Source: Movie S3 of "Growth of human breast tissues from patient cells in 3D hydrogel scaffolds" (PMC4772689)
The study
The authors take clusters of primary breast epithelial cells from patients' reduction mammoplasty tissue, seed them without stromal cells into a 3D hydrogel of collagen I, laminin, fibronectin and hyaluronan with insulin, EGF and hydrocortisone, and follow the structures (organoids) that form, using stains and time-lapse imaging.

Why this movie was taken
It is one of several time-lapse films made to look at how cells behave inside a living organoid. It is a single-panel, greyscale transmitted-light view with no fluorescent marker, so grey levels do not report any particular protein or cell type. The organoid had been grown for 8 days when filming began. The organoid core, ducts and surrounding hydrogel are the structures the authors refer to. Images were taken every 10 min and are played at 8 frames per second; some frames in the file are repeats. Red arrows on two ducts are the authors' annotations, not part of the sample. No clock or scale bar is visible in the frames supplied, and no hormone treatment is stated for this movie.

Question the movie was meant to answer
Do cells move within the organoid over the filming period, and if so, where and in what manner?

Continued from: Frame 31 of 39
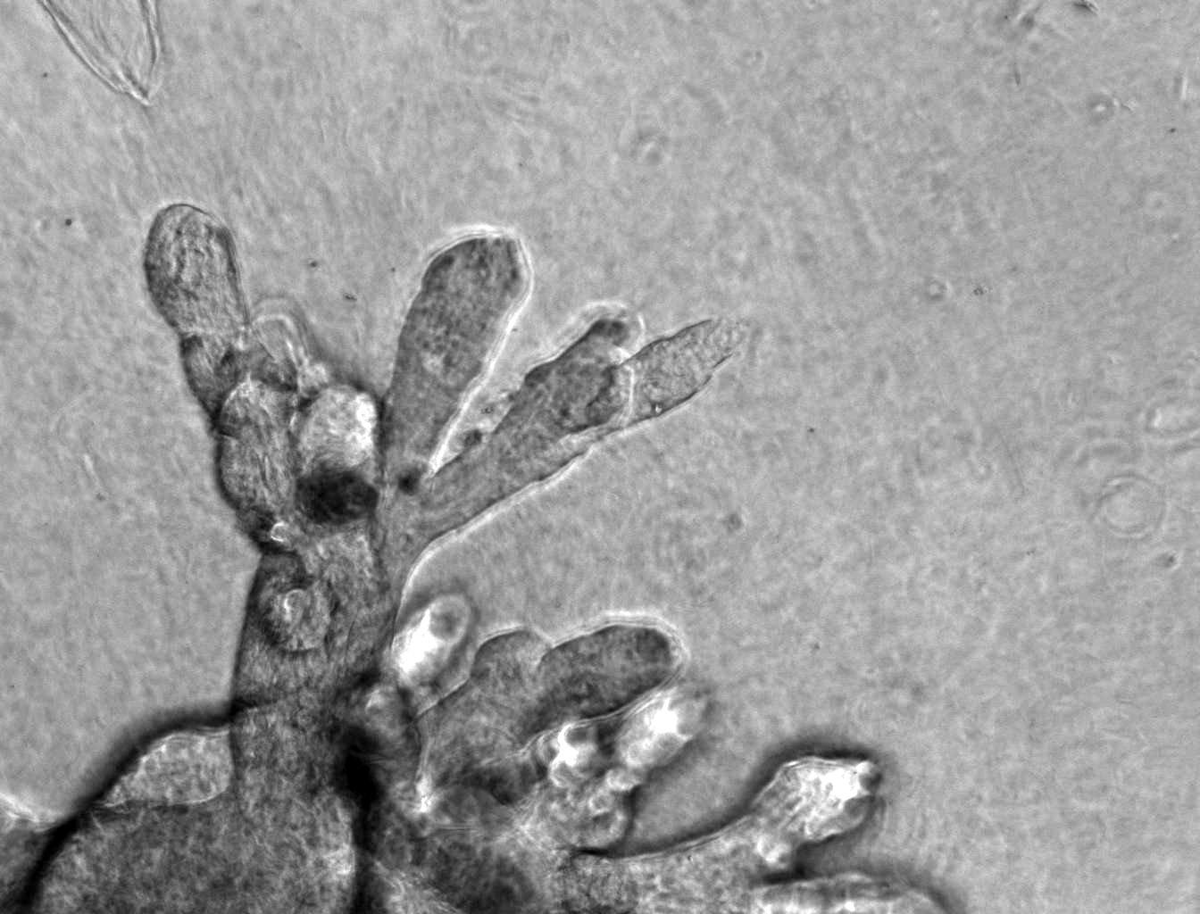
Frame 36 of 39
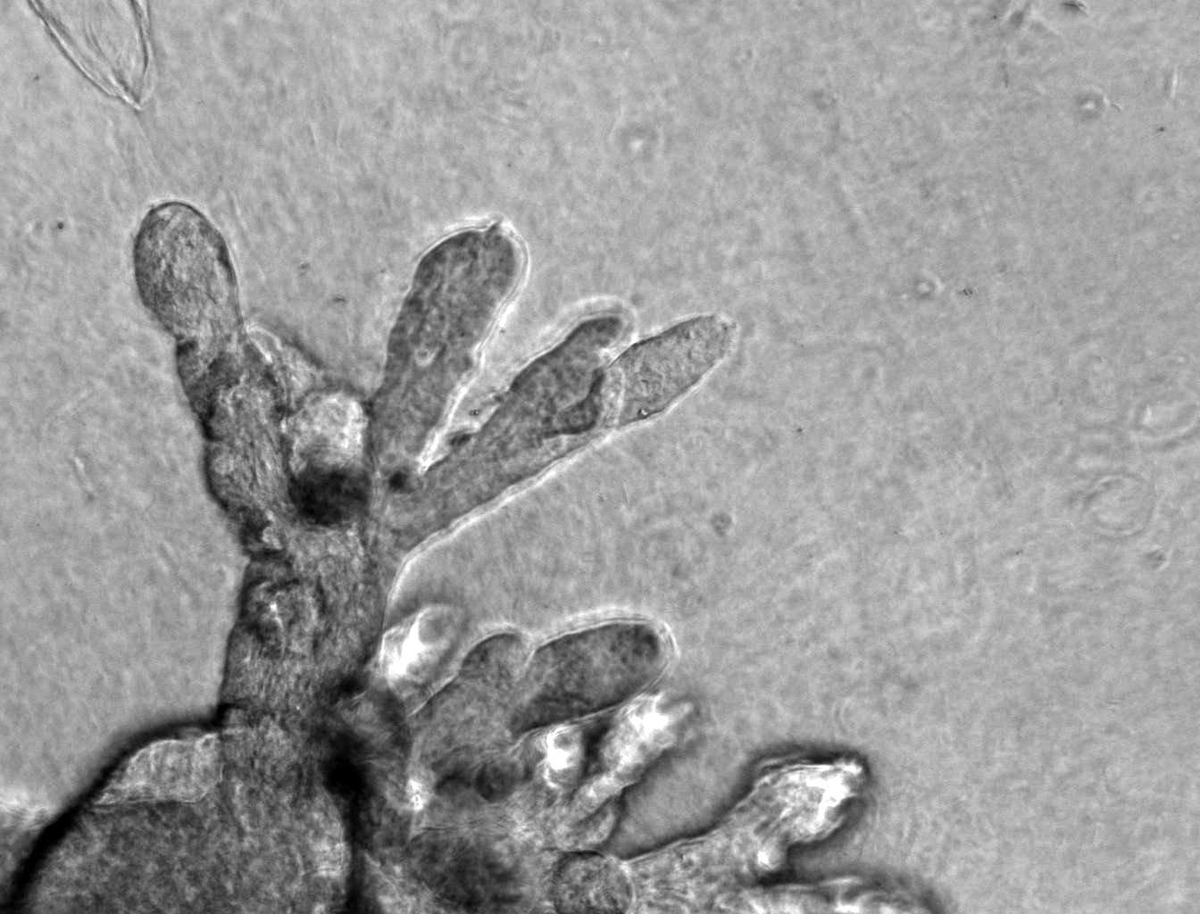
The blunt duct now shows its first hint of forward movement at the tip. Its flattened end domes out by about 2 to 3% of the duct's length, the tissue behind it advances by a similar amount, and in the second half of the interval a small pointed peak stands out from the dome while the inner margin turns wavy. Leading cells probably pushed or crawled outward, with the peak a short protrusion, but the gain is small enough for focus change to contribute. The pale spot sharpens again as a ring, so closure of a gap looks doubtful and a small vacuole or lumen-like pocket more likely.

The pointed duct's frayed end fills into a smooth, rounded tip without clear advance, as if cells withdrew fine protrusions and gathered behind the front. On the lower duct, the cleft between its two lobes becomes more distinct, consistent with local cell repacking or early lobe separation.

The upper duct's head becomes rounder. The loop beside it collapses, leaving a granular wedge edged by a faint strand, possibly matrix under tension. The trunk's ring-like body blurs back into folds, confirming how strongly focus shapes such profiles.

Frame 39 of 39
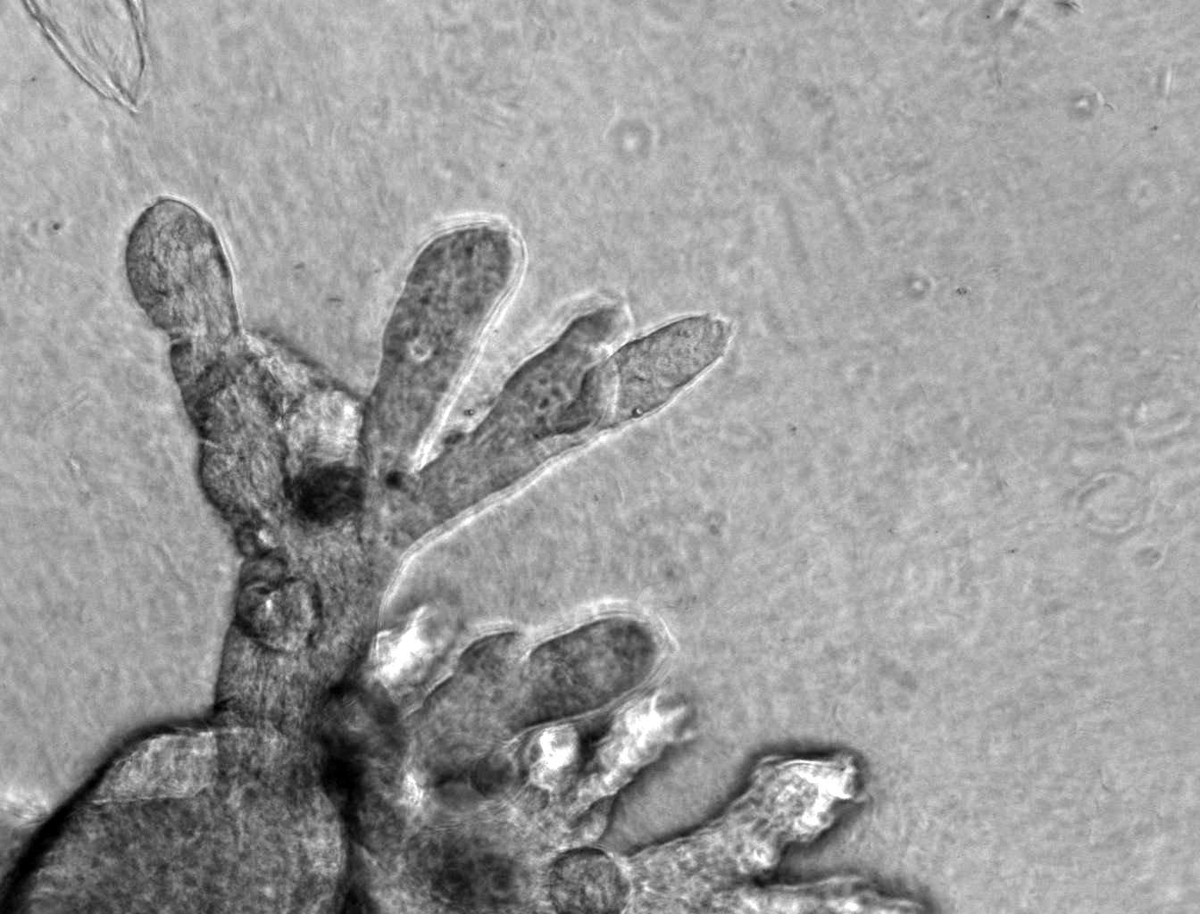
The epithelium ends the film with tissue in the blunt duct still creeping tipward inside a cohesive outline. Over a nominal 30 min the duct loses its small peak, which was therefore a brief protrusion, but the dome beneath it holds its position or gains slightly. The pale spot rounds up as a ring and moves a little farther from the base, as a small vacuole or lumen-like pocket carried by the surrounding cells would.

The lower duct's flattened end rounds while its cleft persists, consistent with shifting cortical tension or local cell repacking. In the pointed duct, small ring-like profiles gradually appear beside the side lobe. They could be vacuoles, nuclei or rounded cells, whether newly formed or coming into focus; its tip does not clearly advance.

Lengthwise streaks persist in the trunk, but no cell can be traced into a duct, and the trunk's texture drifts if anything toward the core. The film therefore supports tipward tissue movement within the blunt duct and reversible remodelling at the tips; whether the trunk supplies those cells, and whether the pointed duct does the same, remains unproven.

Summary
Human breast epithelial cells have built a branched organoid without stroma. In the mammary gland, cell-cell adhesion holds such epithelium together, while actomyosin and integrins let cells exchange neighbours and pull on matrix. The film spans nominally about 5 h; the first image is held until just before frame 10.

From about 20 min (frame 11) to about 2 h (frame 21), a pale slit and the tissue around it move tipward inside the blunt duct, closing about a fifth of the slit's distance to a nearly stationary tip. The movement pauses until about frame 28, then resumes slowly to the end, when tip and interior edge forward together. Tip shapes change throughout: the blunt tip is domed by frame 21, angular by frame 31, briefly peaked around frames 34 to 37 and smooth at the end; the pointed tip is squared at frame 21, frayed at frame 31 and rounded at frame 39. Measured from the dark spot at their shared base, both marked ducts keep their length to within about 5%. Focus drifts throughout and contributes to the apparent remodelling.

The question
Yes, for one duct. Tissue moves along the blunt duct toward its tip, the direction of the authors' arrow: the pale slit gains roughly 12% of the duct's length away from the base, neighbouring texture shifts the same way, and it comes in two bouts with a pause. A steady drift of stage or focus would not readily give that, but focus could alter the amount. The manner looks collective, with no cell seen leaving the epithelium and no single cell traced. Early on the interior moves while the tip stays, so the cells probably crowd behind it. In human mammary organoids in collagen, cells move collectively back and forth along branches because they travel faster than the tip invades (PMC10903482); the pause here fits, but no clear return phase was seen. In the pointed duct, texture near the base hints at tipward motion, but it is not sustained enough to confirm. No stream from trunk to ducts could be shown. Tip margins remodel reversibly.

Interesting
1. The organoid may be pulling in its gel. A folded matrix-like structure beyond the unmarked upper duct closes about a third of its distance to that duct's end (frames 10 to 39), although the duct barely lengthens. Gel specks near the ducts move in differing directions, so they are an imperfect fixed reference. In collagen, moving cells inside mammary branches draw matrix toward the tips (PMC8115695). Confidence is moderate. Test with embedded beads, fibre imaging and myosin inhibition.

2. A translucent loop beside the upper duct shortens toward the branch point, fastest after frame 26, and by frame 36 leaves only a granular wedge. It could be a collapsing matrix sleeve, a gel fold or a retracting thin outgrowth. I am fairly sure it shortens, but not what it is. Membrane and collagen labels in z-stacks would tell.

3. The trunk may stretch while the marked ducts do not: its round body and basal texture move away from the branch point, mostly by frame 31. Cell intercalation could do this, but so could tilt. Confidence is low; test with three-dimensional nuclear tracking.

